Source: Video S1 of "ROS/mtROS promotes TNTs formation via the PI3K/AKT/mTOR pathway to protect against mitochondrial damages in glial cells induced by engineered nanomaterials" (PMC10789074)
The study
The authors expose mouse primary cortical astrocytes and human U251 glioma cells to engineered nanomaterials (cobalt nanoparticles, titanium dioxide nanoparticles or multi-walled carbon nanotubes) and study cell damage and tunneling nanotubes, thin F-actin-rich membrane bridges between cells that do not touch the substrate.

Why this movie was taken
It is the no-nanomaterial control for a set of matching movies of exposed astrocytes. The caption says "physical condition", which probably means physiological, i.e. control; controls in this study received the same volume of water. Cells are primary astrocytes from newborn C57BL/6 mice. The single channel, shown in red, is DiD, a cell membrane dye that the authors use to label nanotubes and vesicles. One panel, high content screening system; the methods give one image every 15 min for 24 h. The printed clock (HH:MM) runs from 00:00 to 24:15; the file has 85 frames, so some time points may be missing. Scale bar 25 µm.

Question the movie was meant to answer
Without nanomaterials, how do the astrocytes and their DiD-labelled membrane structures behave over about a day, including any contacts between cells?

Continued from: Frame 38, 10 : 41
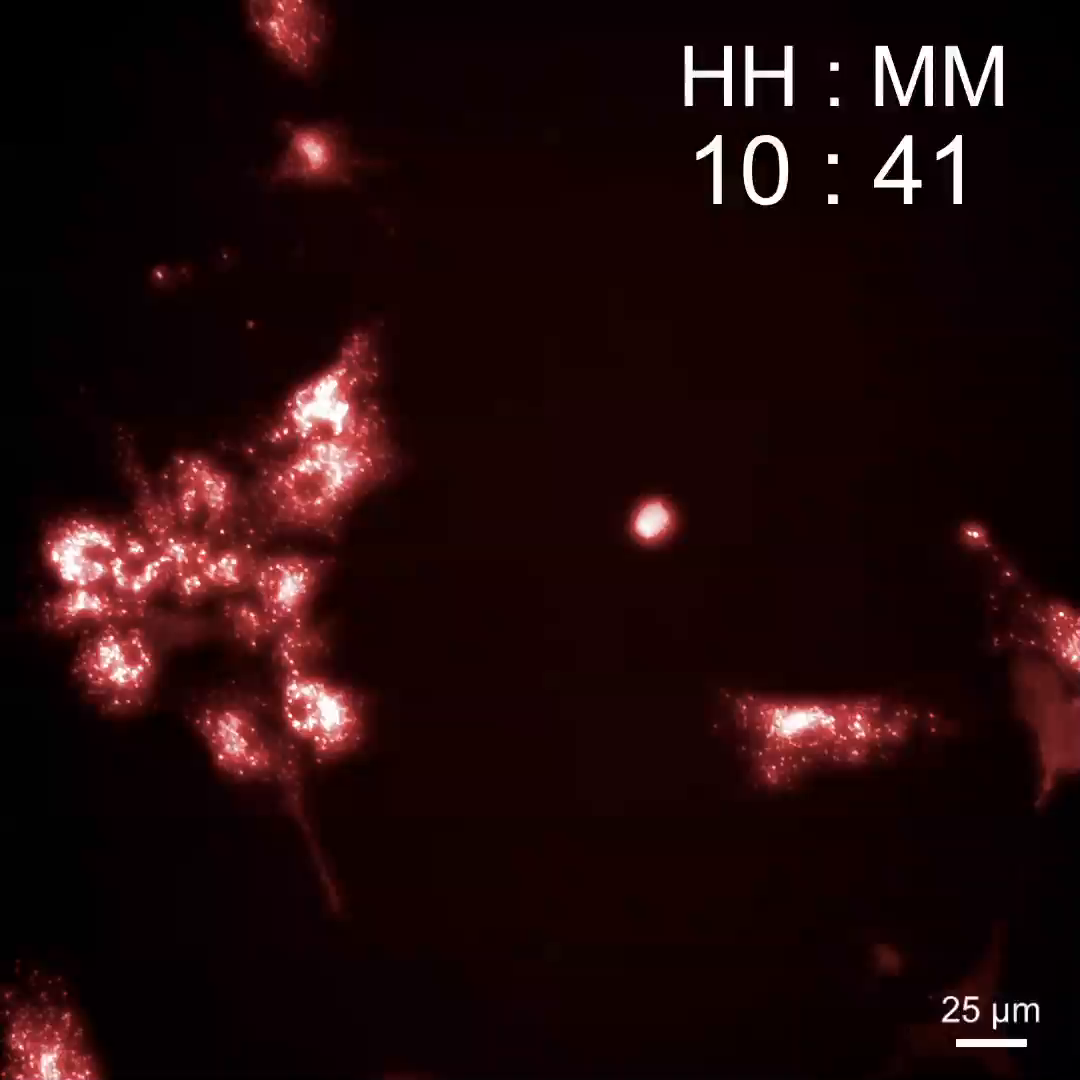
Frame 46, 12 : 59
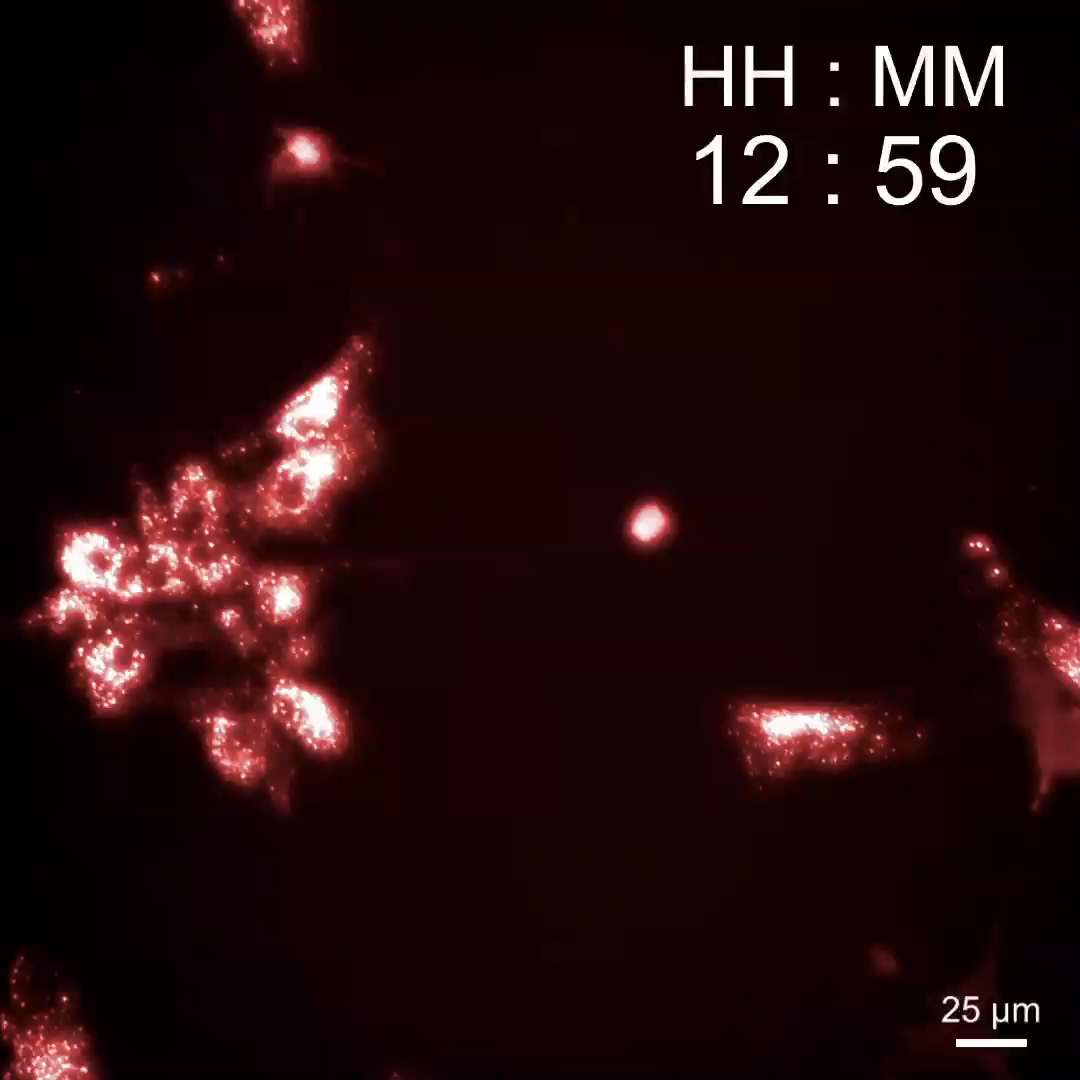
The island's lower astrocyte abandons its exploratory process. The tip barely moves until 12:08, then withdraws about 40 µm by 12:59, mostly before 12:42, leaving a short tapered stub. Neighbouring cells stay visible and sharp, so focus loss is unlikely. Tip adhesions probably failed, letting actomyosin tension and loss of microtubule support pull the shaft in; the process never reached a partner. As it shortens, the adjacent cell body becomes more elongated and lies several µm closer to its neighbour.

Elsewhere, a tapered, punctate process becomes clearer at the island's outer side, and a very faint straight one appears opposite, pointing toward the rounded cell without visibly reaching it. Both may be exploratory processes, but the second is near background.

DiD patches become more solid, with clearer rings around presumed nuclei, consistent with continued perinuclear endosome accumulation. The stretched cell's central patch also condenses. The diffuse cell still lacks puncta, and the rounded cell is unchanged.

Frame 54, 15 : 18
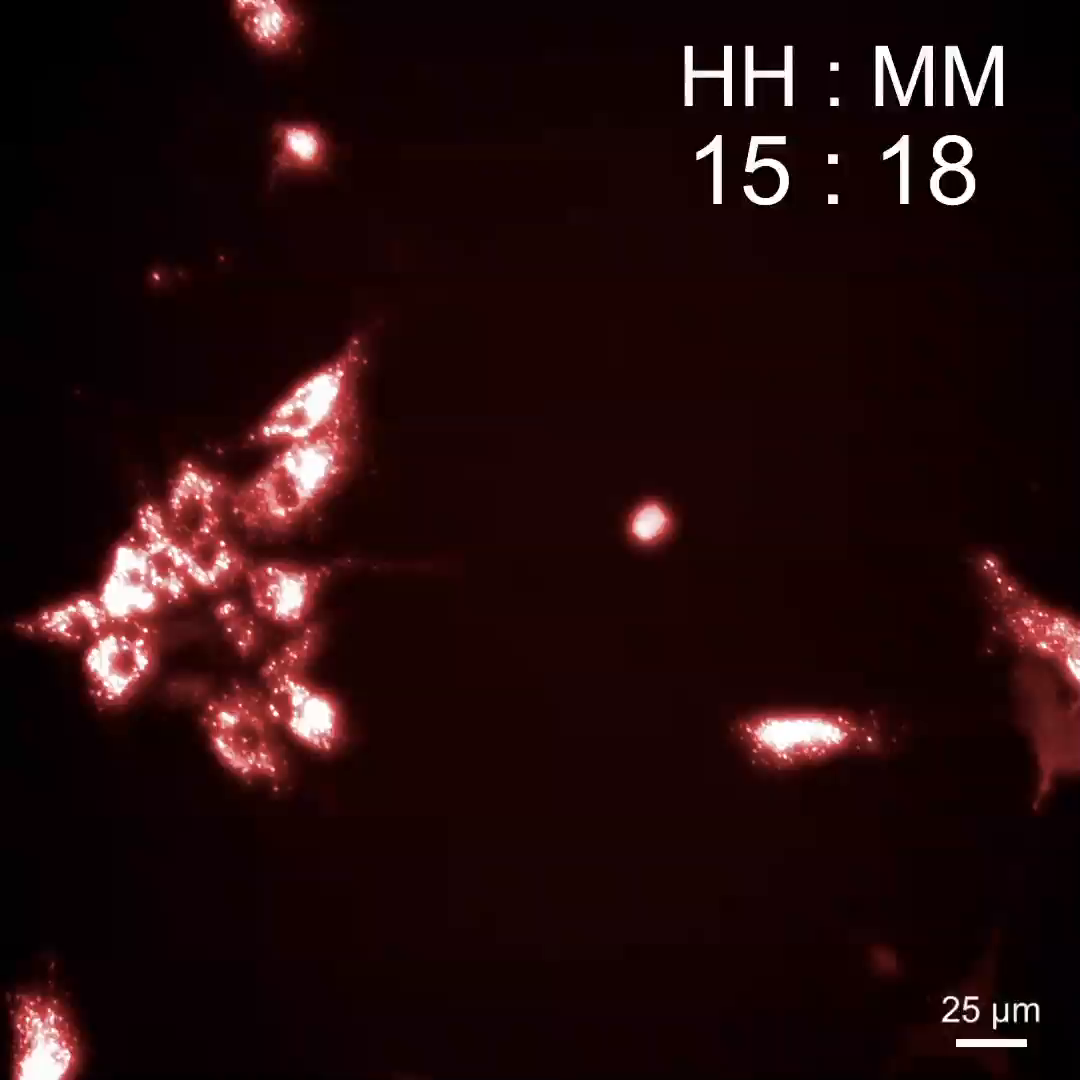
The astrocytes are contracting and drawing together, while some still send processes outward. From about 13:51, the island's brightest outer cell moves roughly 15 µm inward and packs against its neighbours. The rounded cell stays put, so this is real movement, probably driven by actomyosin pulling through cell contacts. The paper's MitoTracker movie of the same field agrees, with the island's area falling by nearly a tenth here. The adjacent outer cell narrows into a spindle with a tapered, punctate tip, as expected under tension. The lower stub disappears by about 13:17, completing that withdrawal.

The stretched cell's DiD-rich body shortens from about 70 to 55 µm, with puncta along its margins moving inward. Its rear and sides really draw in, but a dim forward arm, invisible in DiD, persists in the MitoTracker movie and sends a narrow spike to within about 15 µm of the neighbour. The neighbour's beaded strand becomes a continuous tapered arm, so it was not simply an abandoned retraction fibre.

The faint straight process becomes clearer, reaching about 45 µm from a cell at the island's edge, but ends well short of the rounded cell and bridges nothing.

Brighter, more compact DiD patches may reflect cell contraction as well as endosome accumulation. The diffuse cell still lacks puncta, and the rounded cell is unchanged.

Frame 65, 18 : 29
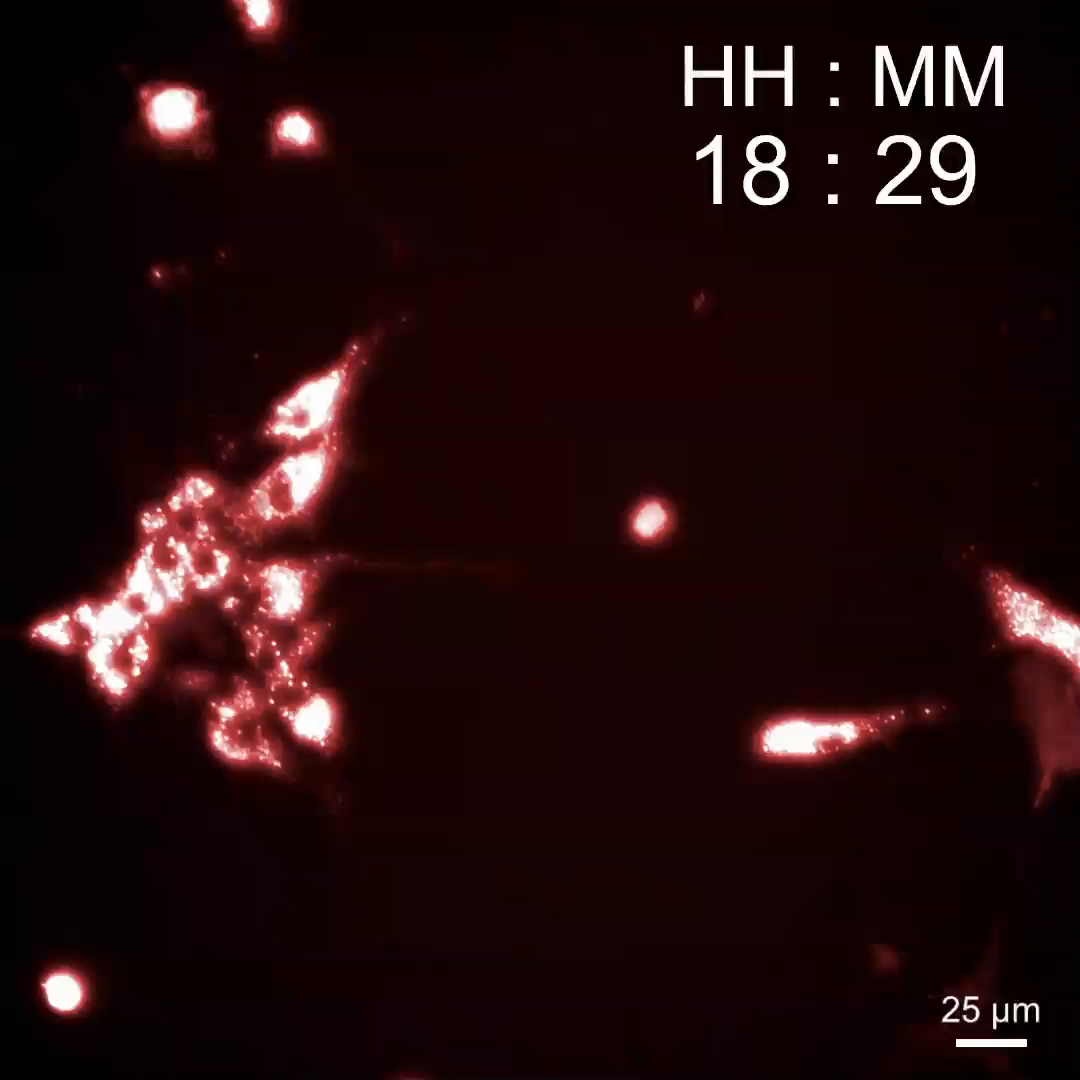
The astrocytes continue to contract while sending processes outward, and one isolated cell abandons its spread shape. The corner cell below the island, punctate and elongated at first, draws up by roughly 30 µm into a compact body and becomes a sphere about 15 µm across by 17:19, after which it shifts by a few µm between frames, as a loosely held cell would. Cortical actomyosin contraction with loss of adhesions probably drives this. Unlike the first rounded cell it carries MitoTracker in the paper's movie of the same field, so it may have been alive as it rounded; mitotic rounding or early death is possible, and no division has followed by 18:29.

The stretched cell polarises: its blunt end pulls in while a tapered, punctate process appears about 20 µm ahead, preceded from 16:10 by isolated puncta in the space between it and the neighbour. DiD shows a gap, but in the MitoTracker movie a thin strand spans it from about 16:10. The forward spike grew across, so a dim bridge already joins the pair.

The island's straight process gains nearly 20 µm, to about 65–70 µm, still short of the rounded cell. A faint process appears below the island by 17:19. By 18:29 another runs from the compact upper cell toward the island's upper cell, whose own tapered tip extends; no junction is resolved.

The bright sphere near the upper cells is present only at 18:29, so it is probably a drifting detached cell.

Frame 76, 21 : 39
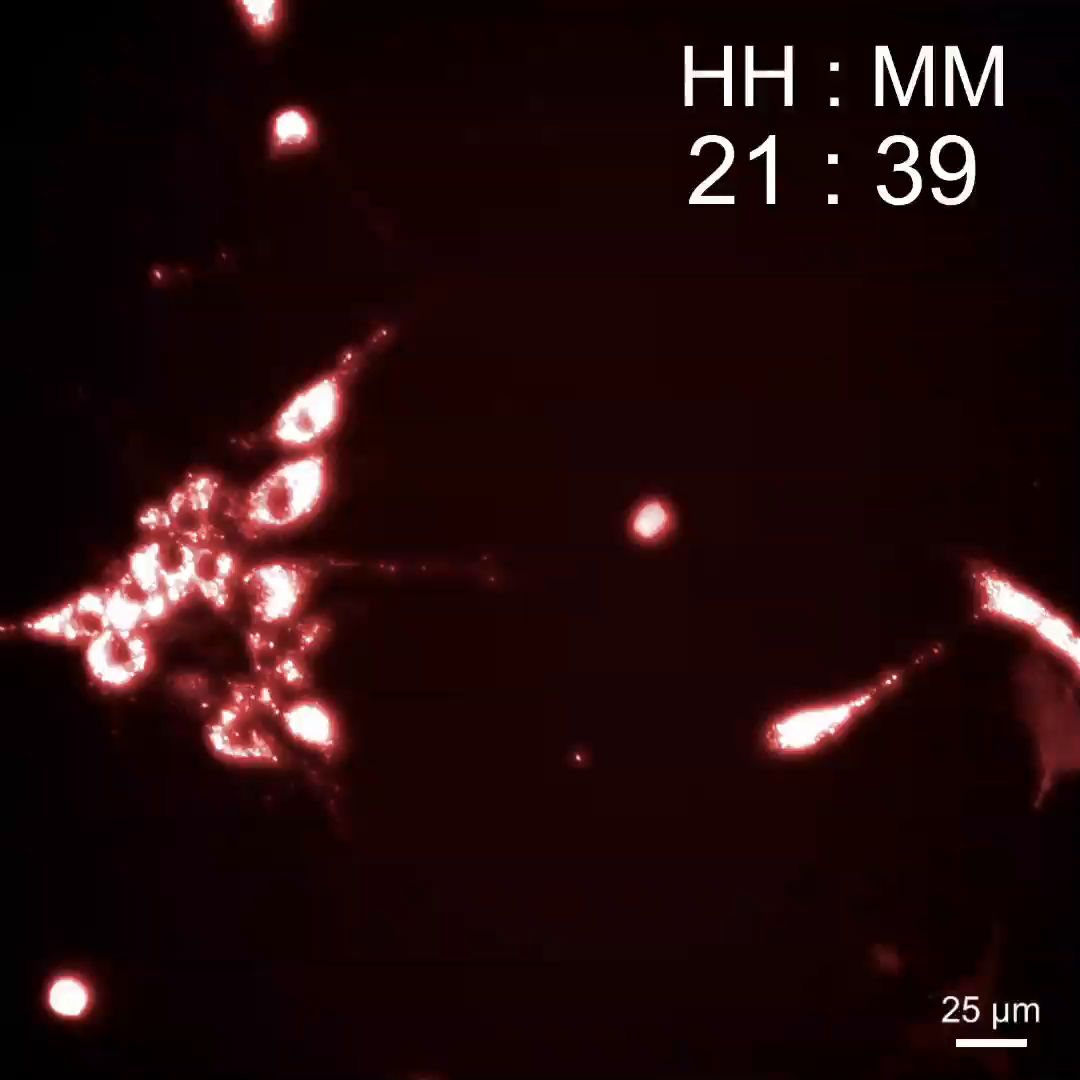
The astrocytes stay drawn into compact bodies as the dim bridge between two of them tightens. The formerly stretched cell's punctate process swings about 20 µm sideways until it points straight at the nearer end of its neighbour, and its body becomes teardrop-shaped. In DiD its last punctum stops about 16 µm short. In the paper's MitoTracker movie of the same field, however, a curved strand already joins the cells and straightens and thins over these hours. Tension along an attached strand, with the membrane beside it withdrawing, therefore explains the swing better than an exploring tip that steers. The neighbour also narrows into a dense rod.

In the island, the upper pair's punctate marginal link fades, and the upper cell's taper thins to a beaded strand. The straight process stops lengthening at about 70 µm. Puncta become clearer along it and at its tip, which hooks and briefly forks, probably vesicles carried outward on microtubules into an exploring end. An outer cell also extends a thin process out of view. The compact upper cell's faint process stays short of a visible junction with the island's upper cell.

The corner cell stays spherical and undivided for over four hours since 17:19, making normal mitosis unlikely and detachment or death more plausible. The extra sphere is gone by 18:46, supporting a drifting cell.

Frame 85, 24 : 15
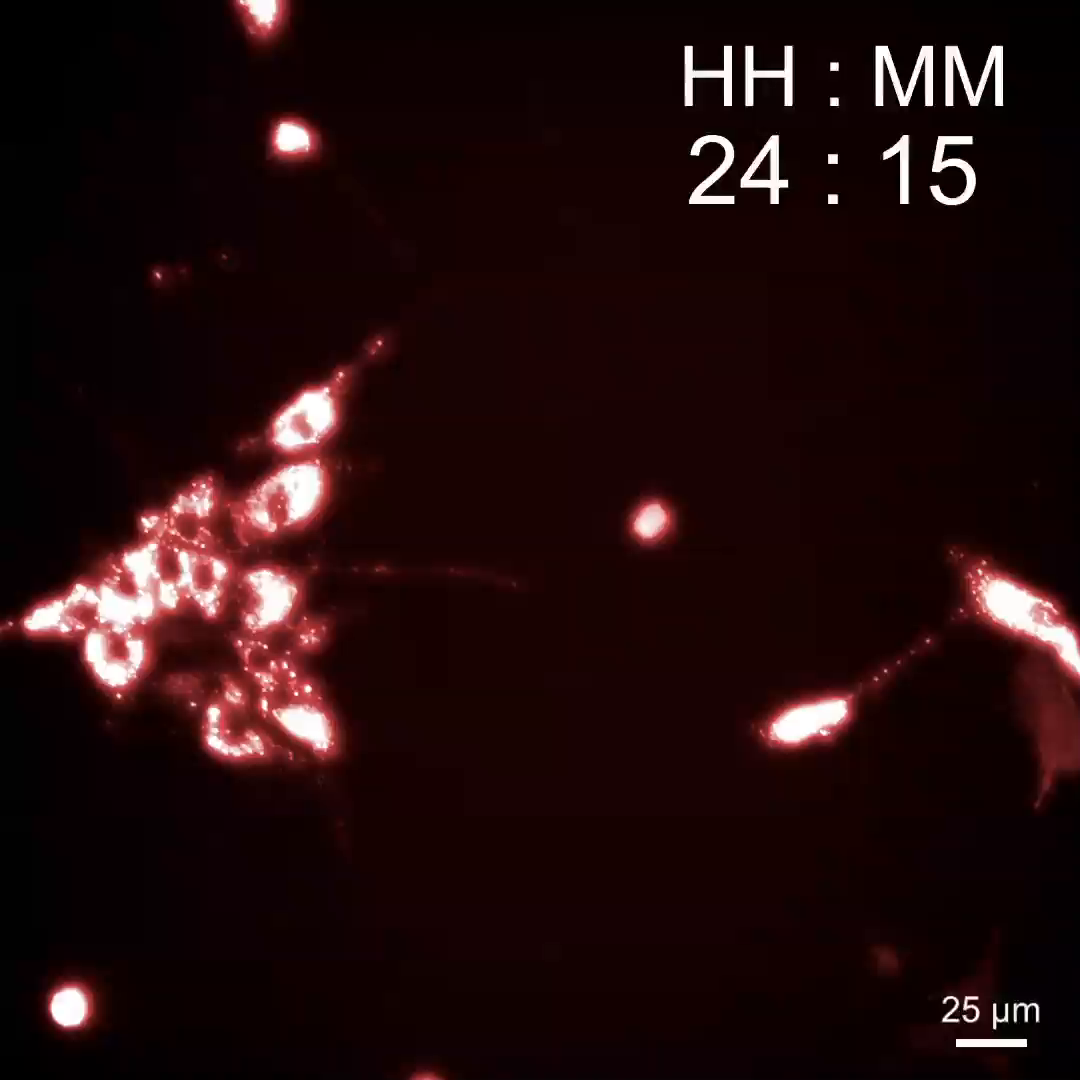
The link between the formerly stretched astrocyte and its neighbour becomes easier to see, but it is not newly made here. The process's last DiD punctum stays almost in place, while the neighbour pushes a short, spiky, punctate extension about 8 µm toward it. The unmarked stretch between the two cells' puncta thus narrows from about 16 to 12 µm by 23:58; the 24:15 image repeats that frame. The paper's MitoTracker movie of the same field shows a thin strand filling this stretch throughout, so DiD reveals only its vesicle-bearing parts. The shaft thins to a beaded strand and the body compacts.

Several puncta in the shaft slide about 5 µm back toward the cell body, as retrograde transport or shaft shortening would produce, and none crosses to the neighbour. The strand is a candidate nanotube or an ordinary astrocyte process: suspension above the substrate, F-actin and membrane continuity are untested.

The island's straight process holds at about 70 µm. By 23:06 the lower cell of the upper pair shows a faint process, about 20 µm long. The lower bright cell elongates slightly.

The initially rounded cell never divides or spreads all day, and the corner cell stays spherical. Unexposed astrocytes thus internalise DiD, contract and form thin links, the baseline for comparison with exposed cells.

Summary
Astrocytes spread by balancing actin-driven protrusion and adhesion against actomyosin contraction, while endocytosis carries surface membrane inward. Here, flat, diffusely labelled cells gained DiD puncta within 1–2 h, and the stretched cell followed from about 02:53. By 07:48 the label surrounded presumed nuclei, probably in late endosomes and lysosomes. As DiD left the thin margins, cells looked as if they were shrinking, but the paper's MitoTracker movie of this same field shows the sheet and arms still spread then.

Real contraction came mainly later. The island's lower cell extended a process, then withdrew about 40 µm between 12:08 and 12:59. From about 13:51 the island packed together; in the MitoTracker movie its area fell by about a quarter between 12:59 and 19:55. One isolated cell rounded by 17:19 and did not divide.

Outgrowth continued alongside contraction. A straight process from the island grew to about 45 µm by 15:18 and 65–70 µm by 18:29, then stalled, reaching no cell. The formerly stretched cell's process filled with puncta and lined up with its neighbour by 21:39.

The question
The movie answers partly. Unexposed astrocytes stay active for a day: they internalise DiD (02:19–10:41), contract (13:51 onward), and extend and withdraw processes (10:41–12:59). Short strands and broad contacts join neighbours from the start. One longer link forms: DiD shows it as a beaded process whose last punctum ends about 12 µm from the neighbour's by 23:58, while the MitoTracker movie shows a continuous strand from about 16:10, apparently made by a spike growing across and then pulled straight.

Outgrowth and cells drawing apart are the two recognised routes to nanotubes and can act together (PMC6627088). Whether this strand is suspended, contains F-actin or is open-ended cannot be seen, so no nanotube is proven. No vesicle transfer was seen. DiD alone misses thin, vesicle-poor parts, so it undercounts links. One sparse field cannot set a control frequency, and the caption only probably means untreated.

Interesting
1. Control cells lose spread area after about 13 h, and one rounds up. Cells in the paper's cobalt and titanium dioxide DiD movies also become compact, so this is not specific to exposure. Imaging light, dye load or medium could contribute. I am confident of the contraction, not its cause. Test: compare unlabelled or rarely illuminated cells, with a death dye and myosin inhibition.

2. Two bodies carry DiD but no MitoTracker: the sphere present from the start and the diffuse cell beside the stretched cell's neighbour. MitoTracker normally accumulates where there is membrane potential (PMC10917768), so both are probably dead or depolarised. The diffuse cell nevertheless gains DiD until about 14 h, and the island's signal roughly doubles by 08:00, which suggests dye still entering from the medium. Confidence in death is moderate, in late uptake low. Test: viability dye, and DiD in thoroughly washed cells.

3. Puncta line the link and slide about 5 µm back toward the cell body, and none crosses. A strand can therefore join two cells for hours without visible DiD transfer. Confidence is moderate, from one link at 17 min intervals. Test: faster imaging, with F-actin in 3D and photobleaching across the strand.

